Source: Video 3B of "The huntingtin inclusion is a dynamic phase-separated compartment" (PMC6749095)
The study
The authors express exon 1 of mutant human huntingtin, with 72 glutamines and fused to GFP (mHtt(72Q)-GFP), constitutively in budding yeast (Saccharomyces cerevisiae, BY4741 background), and use live imaging to study its aggregates, from large inclusion bodies to small cytoplasmic particles.

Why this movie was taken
It is part of the work on Hsp104, a chaperone that can pull aggregated proteins apart. The cells carry mHtt(72Q)-GFP (green) and Hsp104 tagged with mCherry at its own genomic locus (red). Settings were chosen on cells with GFP alone so that no GFP signal appears in the red channel. Spinning-disk confocal imaging of living cells; the channels were taken alternately, 200 ms exposure each. Green is on the left and red on the right, showing the same region, 3 µm wide, with part of the cytoplasm and vacuole. The sequence has 52 frames covering 21 s and is played 5 times in a row. No clock or scale bar is mentioned.

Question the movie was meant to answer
How are the mHtt and Hsp104 signals distributed in this part of the cell, and how do the two compare over time?

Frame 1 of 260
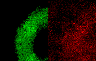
This is a 3 µm piece of one living yeast cell, with a curved band of cytoplasm lying between the cell edge and the vacuole. The cell constantly makes mHtt(72Q)-GFP, a huntingtin fragment whose long glutamine stretch lets it self-associate into particles ranging from small mobile assemblies to large inclusion bodies. It also makes Hsp104-mCherry from the native locus. Hsp104 is known from other work to be a hexameric ATPase that, with Hsp70 and Hsp40 partners, threads polypeptides out of aggregates through its central pore; where it has much substrate to bind, it can concentrate as foci. The movie asks whether Hsp104 gathers on mHtt particles here and moves with them, or stays dispersed.

At the start, mHtt fills the cytoplasm and is excluded from the vacuole, whose lumen is dark. No inclusion body lies in this region. The slightly brighter mHtt patches could be small assemblies, but one short exposure cannot separate them from photon noise. Hsp104 is much fainter and grainier, spread broadly through the cytoplasm with a less distinct vacuolar boundary and no convincing focus. Scattered bright Hsp104 points are probably noise, so persistence and coordinated movement in later frames will be the real test.

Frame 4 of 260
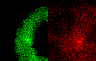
A mobile mHtt particle becomes clear within about a second, and Hsp104 is enriched around it. mHtt concentrates into a compact patch beside the vacuole in frame 2. The patch barely shifts in frame 3, then in frame 4 lies nearly half a micrometre farther along the cytoplasmic band. It probably drifted into the optical section, since assembly from dispersed mHtt within 0.4 s is less plausible. The uneven steps suit diffusion, though one short path cannot exclude transport.

Hsp104 is less simply matched at first. In frames 2 and 3 its enrichment is broad, and its centre already lies about 0.3 µm farther along the band than mHtt. By frame 4 it is a fairly compact focus close to mHtt's new place. Bleed-through was excluded by the settings, so Hsp104 is probably bound to the particle, directly or through partner chaperones. The early lead could mean that Hsp104 was exposed after mHtt while the particle was moving, or that a broad Hsp104 pool already lay there. mHtt does not visibly dissolve, so co-movement shows association, not disaggregation.

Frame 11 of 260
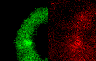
The mHtt particle now lingers beside the vacuole and moves back and forth instead of continuing along the cytoplasmic band. From frame 4 to 6 it shifts to the vacuolar edge, stays there through frame 8, pressed closely against the boundary, then backs away in frames 9-10 and returns partway by frame 11, staying within a few tenths of a micrometre for about 3 s. Such reversals fit diffusion in crowded cytoplasm, with the vacuole as a barrier, better than steady transport. A loose tether to the vacuole is possible but not shown.

Hsp104 is strongly focused at the particle through frame 8, and both signals broaden in frame 9 before sharpening again. This strengthens the case for one complex carrying both proteins, probably dipping partly out of the optical section, rather than dissolving and re-forming. Hsp104 sits about 0.1 µm to the vacuolar side of mHtt even while the particle pauses, so a small fixed misalignment between channels is likelier there than movement. Hsp104 also stays dispersed around it. A separate, fainter Hsp104 patch appears farther along the band in frame 8 and persists through frame 11 without a compact mHtt counterpart; it may mark another substrate or uneven background.

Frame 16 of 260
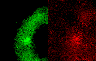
The mHtt particle fades and recovers within about 2 s while still associated with Hsp104, which points to movement through the optical section more than to disassembly. mHtt loses contrast in frames 12-14 as the particle drifts slightly farther along the cytoplasmic band, away from where it first appeared. It forms a compact, bright focus again in frame 15 and moves back the other way by frame 16. Its return to nearly the same place suggests the same particle. Dissolution and re-formation there so quickly is less likely, although a single focal plane cannot rule it out.

Hsp104 does not fade in step. It stays enriched but somewhat broad in frames 12-13, strengthens in frame 14 while mHtt is faintest, and shifts back with the particle by frame 16. Simple defocus should dim both, so part of the mHtt dip may be noise or rearrangement. With co-movement now lasting over 5 s, chance overlap is unlikely, and there is no lasting mHtt loss. The separate Hsp104 patch persists but weakens. From about frame 12 mHtt is slightly and broadly raised there too, so an out-of-focus second particle is possible but unproven.

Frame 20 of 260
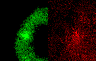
The mHtt particle is still moving within its confined stretch of cytoplasm and still carries Hsp104. mHtt keeps its place in frame 17, moves to the vacuolar edge in frames 18–19, then by frame 20 backs away from the vacuole and shifts about 0.3 µm along the band, toward the separate Hsp104 patch. A larger step after several small ones fits diffusion in crowded cytoplasm, and leaving the vacuole this quickly argues against a stable tether to its membrane.

Hsp104 stays enriched around the particle, broad in frames 17–18 and more compact in frame 19. In frame 20 it stretches along the band, covering roughly the old and new mHtt positions. This is probably the complex moving during or between the alternating exposures, although some Hsp104 trailing behind cannot be excluded. mHtt is as bright as before, so Hsp104 association brings no visible dissolution here.

The separate Hsp104 patch becomes more diffuse, still without a distinct mHtt focus, which weakens the idea of a second particle there.

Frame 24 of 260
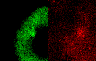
The mHtt particle has swung back across the cytoplasmic band to the vacuole, with Hsp104 still attached. mHtt spreads toward the vacuole in frame 21 and is compact and bright beside it in frame 22. It then slips back along the vacuolar edge in frame 23 and returns in frame 24, moving a few tenths of a micrometre. Repeated return to this boundary again suggests confined diffusion with the vacuole as a barrier. Brief, reversible contact remains possible. Cytoplasm bulges slightly into the vacuole here, so the particle may be pressing on its flexible membrane or lodging in an existing dent.

Hsp104 contracts from its stretched form in frame 20 and follows, becoming a compact focus beside the vacuole by frame 24. This supports motion blur over Hsp104 trailing behind. mHtt dims in frames 23–24 while Hsp104 stays focused. Because the exposures alternate, slight movement out of focus is likelier than extraction of mHtt, but only recovery would help decide. Hsp104 away from the particle remains diffuse.

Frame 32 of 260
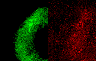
The mHtt particle recovers beside the vacuole, stays there for about 2 s, then leaves. mHtt is broad in frame 25 but compact and bright again in frame 27, and it stays concentrated there through frame 29. This recovery favours the earlier dimming being focus drift or noise rather than lasting extraction of mHtt by Hsp104, which remains enriched at the same spot.

Both proteins lose their focus there by frame 31. In frame 32 mHtt forms an elongated patch roughly half a micrometre or more along the band, where Hsp104 is only weakly and patchily enriched. The same complex has probably moved, perhaps partly out of the section and blurred by its motion. A different particle entering focus is possible, and the weak Hsp104 match leaves its identity open.

The cytoplasmic bulge into the vacuole flattens as the particle leaves, so the particle may have been pushing into a flexible membrane, although its own blurred signal could mimic a bulge.

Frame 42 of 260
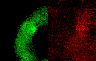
The mHtt particle completes another round trip through its stretch of cytoplasm, with Hsp104 enriched at both ends. By frames 33-34, mHtt and Hsp104 have regathered at matching places away from the vacuolar edge. This makes it likely that the elongated, Hsp104-poor patch in frame 32 was the same complex, blurred or partly out of focus. Hsp104 left no focus where the particle had paused, so it does not mark that site. However, the new place coincides with the separate Hsp104 patch of frames 8-17, so a second particle there cannot be excluded.

After lingering and drifting slightly back through frame 37, mHtt loses contrast in frames 38-39 while Hsp104 stays enriched. By frame 40, mHtt is compact again, a third to half a micrometre back along the band beside the vacuole, where it remains in frame 42. Hsp104 stretches across both positions in frame 40, then gathers around the new one. Pauses and larger steps in both directions again suggest diffusion.

The bulge into the vacuole returns with the particle, though the particle's own blur could mimic it. About 17 s in, mHtt shows no lasting loss.

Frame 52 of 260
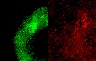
The mHtt particle swings from the vacuolar edge toward the cell periphery and returns, but near the end it loses much of its Hsp104 enrichment. mHtt turns broad and dim in frame 44, gathers nearer the cell edge in frames 45-47, and is compact beside the vacuole again by frames 49-51. In frame 52 it is bright but elongated along the band. The reversals again fit diffusion, with blur or slight defocus during moves.

Hsp104 stays enriched around the particle through frame 48. In frames 49-50 it spreads along the band, and in frame 51 it has hardly any focus although mHtt is sharp. In frame 52 it concentrates roughly 0.2-0.3 µm beyond the brightest mHtt, toward which mHtt itself extends. Partial release, movement between exposures, a separate patch or noise are all possible.

The cytoplasm stays full at the vacuolar side in frames 44-46, while the particle sits nearer the cell edge, so the particle alone does not explain the bulge. Over 21 s, mHtt shows no lasting loss: Hsp104 often accompanies the particle without visibly dissolving it.

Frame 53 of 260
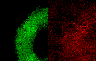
The recording starts over here, so the cell has not lost its mHtt particle. Frame 53 shows the opening moment again, and the disappearance of the bright mHtt focus and the altered vacuolar edge are a jump back of about 21 s, not disaggregation by Hsp104.

Setting the end beside the start is still useful. mHtt begins mostly dispersed, with only a broad, slight enrichment beside the vacuole, and ends with a bright particle near the same stretch. Hsp104 is also weakly enriched there at the outset, so in hindsight the particle may already have been present just outside the optical section. The vacuole has changed too: where the particle lingered early on, the cytoplasmic band has thinned from about 1 µm to about 0.7 µm, while the vacuolar border has receded at the opposite end. The vacuole has probably shifted or changed shape, though a small focus change could do the same. Away from the particle, mHtt looks somewhat dimmer at the end; photobleaching or focus could explain this, so it need not mean that dispersed mHtt was recruited. The Hsp104 offset in frame 52 remains unresolved, because no later moment was recorded.

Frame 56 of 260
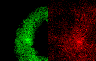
This is a replay of the first second or so, so it adds no independent evidence, but the later record helps interpret it. The mHtt particle again becomes distinct beside the vacuole, barely moves, then steps nearly half a micrometre along the band by frame 56. The centre of the broad Hsp104 enrichment already lies ahead of mHtt in frames 54-55, and becomes a focus near it in frame 56. Since mHtt later faded and recovered repeatedly, drift into the optical section looks a better explanation for its first appearance than sudden assembly.

The pace is also informative. Half a micrometre in about 0.4 s, if diffusive, implies very roughly 0.1 µm² per second. This single large step overstates the average, but it is still well below what a free particle around 100 nm across would manage in water, as expected if crowded cytoplasm restrains it.

The cytoplasmic band thins and the vacuole expands over the same moments. This begins by frame 55, before the particle's large step, so general movement of the vacuole probably contributes, and departure of the particle is not the only cause.

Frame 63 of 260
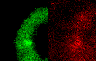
This stretch replays the moments after the mHtt particle's first large step, so it is not a new event, but it does test the diffusion estimate. The particle reaches the vacuolar edge by frame 58, stays against it through frame 60, then backs away. By frame 63 it lies only about 0.2 µm from its position in frame 56, nearly 3 s earlier. Free movement at 0.1 µm² per second would typically carry it about 1 µm in that time. The earlier figure is therefore too high as an average, or the vacuole, cell edge and crowded cytoplasm confine the particle; one short path cannot separate these.

Hsp104 follows the excursion, but its enrichment stays broader than the mHtt focus. Few photons and movement between exposures probably contribute, though a loose shell of chaperone is possible. The Hsp104 patch farther along the band is present from frame 60 and again lacks a compact mHtt focus. Since it later became diffuse, brief Hsp104 clustering on another substrate or out-of-focus material remains only a guess.

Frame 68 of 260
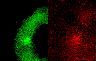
This stretch repeats the particle's brief fade and recovery, and the two proteins do not change in step. mHtt loses contrast in frames 64-66 as the particle drifts slightly farther along the band, then is compact and bright by frames 67-68 after moving back toward where it began. Hsp104 stays enriched but stretched in frames 64-65 and strengthens in frame 66, when mHtt is faintest. With alternating exposures, one particle returning to focus could produce that lead, so it need not mean that Hsp104 arrived first. Still, a particle leaving focus should dim both proteins, so noise or a brief rearrangement of mHtt could contribute.

The timing allows defocus: even a conservative mobility of 0.02 µm² per second would typically shift the particle about 0.2 µm in depth in 1.2 s, enough to dim it partly. Released mHtt molecules would probably spread through the band within a fraction of a second, making a comparably bright focus at nearly the same spot hard to explain without a surviving core. The separate Hsp104 patch still has no compact mHtt partner.

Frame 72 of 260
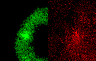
This stretch is also a replay, of frames 17-20, so it adds no independent event, but its run of steps gives a better mobility estimate. The mHtt particle barely moves in frame 69, shifts somewhat under 0.2 µm to the vacuolar edge in frame 70 and a similar distance back along it in frame 71, then moves roughly 0.3 µm away by frame 72. Treated as simple diffusion in the plane, these steps give about 0.02 µm² per second, so my earlier 0.1, taken from one large jump, was too high. Random steps of this average size would often include one as large as the last, so active transport is not needed to explain it. In other yeast cells, small mHtt particles are reported to move by Brownian motion (PMC8368079).

Hsp104 is compact at the vacuolar edge in frame 71 but stretches across the old and new mHtt positions in frame 72. The first playing showed mHtt spreading back toward the vacuole immediately afterward, so depending on which channel was taken first, Hsp104 may record the particle's outward move or its return. Neither reading requires chaperone release, and mHtt remains bright.

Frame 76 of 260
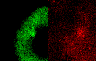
The mHtt particle returns across the cytoplasmic band to the vacuole with Hsp104. This is a replay of frames 21-24, so it shows no new event, and it does not settle which protein was imaged first. mHtt moves back in frame 73, is compact beside the vacuole in frame 74, slips about 0.2 µm along the membrane in frame 75 and returns in frame 76. Hsp104 in frame 73 is still stretched toward the place mHtt had just left, as if lagging, and is compact near the particle in frame 74. In frame 75, by contrast, it lies slightly toward the next mHtt position.

One moving complex sampled by alternating, noisy exposures can produce both patterns, so neither requires Hsp104 to arrive before mHtt or stay behind.

mHtt dims by frame 76 while Hsp104 stays compact, but the first playing showed mHtt recovering within about a second, so this need not be extraction by Hsp104.

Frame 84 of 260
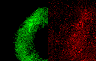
This is a replay of frames 25-32, in which the mHtt particle pauses beside the vacuole and then leaves. It adds no new event, but it lets the pause be set against the mobility estimate. mHtt stays within about 0.3 µm through frame 81, roughly 2 s, when 0.02 µm² per second would typically carry it about 0.4 µm. By frame 84 it has gone some 0.5 µm along the band in about 1.2 s, more than the typical 0.3 µm but within ordinary chance. The vacuole may hold it briefly, as a barrier or by weak contact, but a pause this short needs no special cause.

In frame 80 mHtt shifts slightly while Hsp104 sits nearer both the previous and next mHtt positions, so it cannot settle which channel came first. Both proteins lose focus in frame 83. In frame 84 patchy Hsp104 overlaps the elongated mHtt, a somewhat better match than I first suggested, favouring one blurred complex over Hsp104 release.

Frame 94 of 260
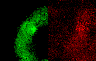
The mHtt particle regathers away from the vacuole and returns to it with Hsp104 enrichment. This is a replay of frames 32-42, so it is not a new event. The return builds up over about a second: mHtt and Hsp104 share a focus in frames 86-87 and drift slightly back by frame 89. mHtt then becomes diffuse along the band in frames 90-91 while Hsp104 already extends toward the vacuole, and mHtt is compact there by frame 92. A net shift of about a third of a micrometre in 1.2 s is just what diffusion at 0.02 µm² per second would give, so no transport is needed.

The focus in frames 86-87 occupies the place of the earlier separate Hsp104 patch, so the particle's identity across the blurred frames is likely but not certain.

mHtt appears to bulge into the vacuole again by frame 94, but a bright particle's blurred signal would push out an apparent edge by itself, so this is weak evidence for a deformed membrane.

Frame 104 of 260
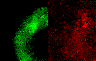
The mHtt particle swings toward the cell periphery and back to the vacuole, and its match to Hsp104 weakens late. This is a replay of frames 42-52, so no new event is added. mHtt spreads across the band in frame 96, gathers nearer the cell edge in frame 97 and is compact beside the vacuole in frames 101-103. It then stretches along the band by frame 104.

Hsp104 overlaps the particle but from about frame 99 also extends farther along the band. It is still focused at the particle in frame 100, but declines over the next three frames, until in frame 103 it forms hardly any focus while mHtt is at its sharpest. A decline lasting over a second is hard to explain by alternating exposures or defocus, which should affect mHtt too. Partial Hsp104 release or a separate Hsp104 patch now seems at least as likely as simple movement of one complex, although the signal is noisy. In frame 104 Hsp104 lies only 0.2-0.3 µm beyond the brightest mHtt, and elongated mHtt reaches toward it, so a moving complex remains possible. mHtt stays bright, giving no sign of disaggregation.

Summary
The yeast cell constantly makes mHtt(72Q)-GFP, some of it dispersed through the cytoplasm and some in a particle enriched in Hsp104. From other work, Hsp104 threads polypeptides out of aggregates with Hsp70 and Hsp40 (PMC11478891), yet deleting HSP104 prevents mHtt particles and inclusions from forming at all (PMC8368079). The cell starts with mHtt dispersed and no clear focus. A particle becomes distinct at about 0.4 s, probably by drifting into the optical section. It then wanders between vacuole and cell edge: along the band by 1.2 s, away from the vacuole at 7.7 s, back by about 9 s, away at 12.5 s, back by 16 s and again by 19-20 s. Its path fits diffusion at roughly 0.02 µm² per second in the plane, confined across the cytoplasmic band but not evidently along it, without need for transport. mHtt dims and recovers repeatedly (about 4.5-5.5 s, 9-10 s, 15 s and 17.5-19 s). Defocus is likelier than dissolution, although Hsp104 does not dim in step. Hsp104 accompanies the particle until about 19 s, then its enrichment fades by 20 s while mHtt stays sharp. mHtt shows no lasting loss by 21 s. Meanwhile the vacuole appears to shift, thinning the cytoplasm where the particle first lingered. The cell's next four rounds are replays, so they add no independent evidence.

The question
The movie answers this partly. Both proteins have a dispersed cytoplasmic pool. mHtt also concentrates in one apparent mobile particle, and Hsp104 is enriched there as a broader, weaker focus. Their shared movement is clearest in frames 4-30 and 33-43, and Hsp104 leaves no focus where the particle had paused. This makes association likely, since cells with GFP alone gave no signal in the Hsp104 channel. The match is poor or ambiguous in frames 2-3, where Hsp104 lies about 0.3 µm ahead, in 31-32, and from frame 49; in frame 52 Hsp104 lies 0.2-0.3 µm beyond the brightest mHtt. A constant displacement of about 0.14 µm between the proteins is probably channel misalignment. Noise, alternating exposures and a single plane prevent measuring binding or its stability. With no Hsp104 mutant compared, and only 21 s recorded, the movie cannot show whether Hsp104 is helping to form, maintain or dismantle the particle.

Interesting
1. Hsp104 and mHtt do not always match. Hsp104 forms a patch without a compact mHtt partner in frames 8-17, at the place the particle occupies in frames 33-38, and it fades from a sharp mHtt particle in frames 49-51. The patch could be a second, out-of-focus particle or another misfolded protein; the fading could be chaperone release. My confidence is low. Simultaneous two-colour imaging in three dimensions, with cells lacking mHtt as a control, would test this.

2. The mHtt particle repeatedly returns to the vacuole, and the vacuolar contour often seems to bulge there (frames 22-29, 40-43). The vacuole could be a passive barrier, a flexible surface or a weak binding site. I am fairly sure of the returns, but not of membrane deformation: particle blur can mimic it, the bulge persists in frames 44-46 with the particle nearer the cell edge, and the whole contour drifts. A vacuolar membrane marker and tracking against inert particles of similar size would help.

3. The vacuole is sharply dark for mHtt but less so for Hsp104-mCherry. The mHtt display cuts off all faint signal, so the contrast is exaggerated. Out-of-focus light, autofluorescence or mCherry surviving vacuolar proteases could contribute; red fluorescent protein does resist degradation in mammalian lysosomes (PMC9385206). My confidence is low. Untagged cells, a vacuole dye and autophagy or protease mutants would separate these.

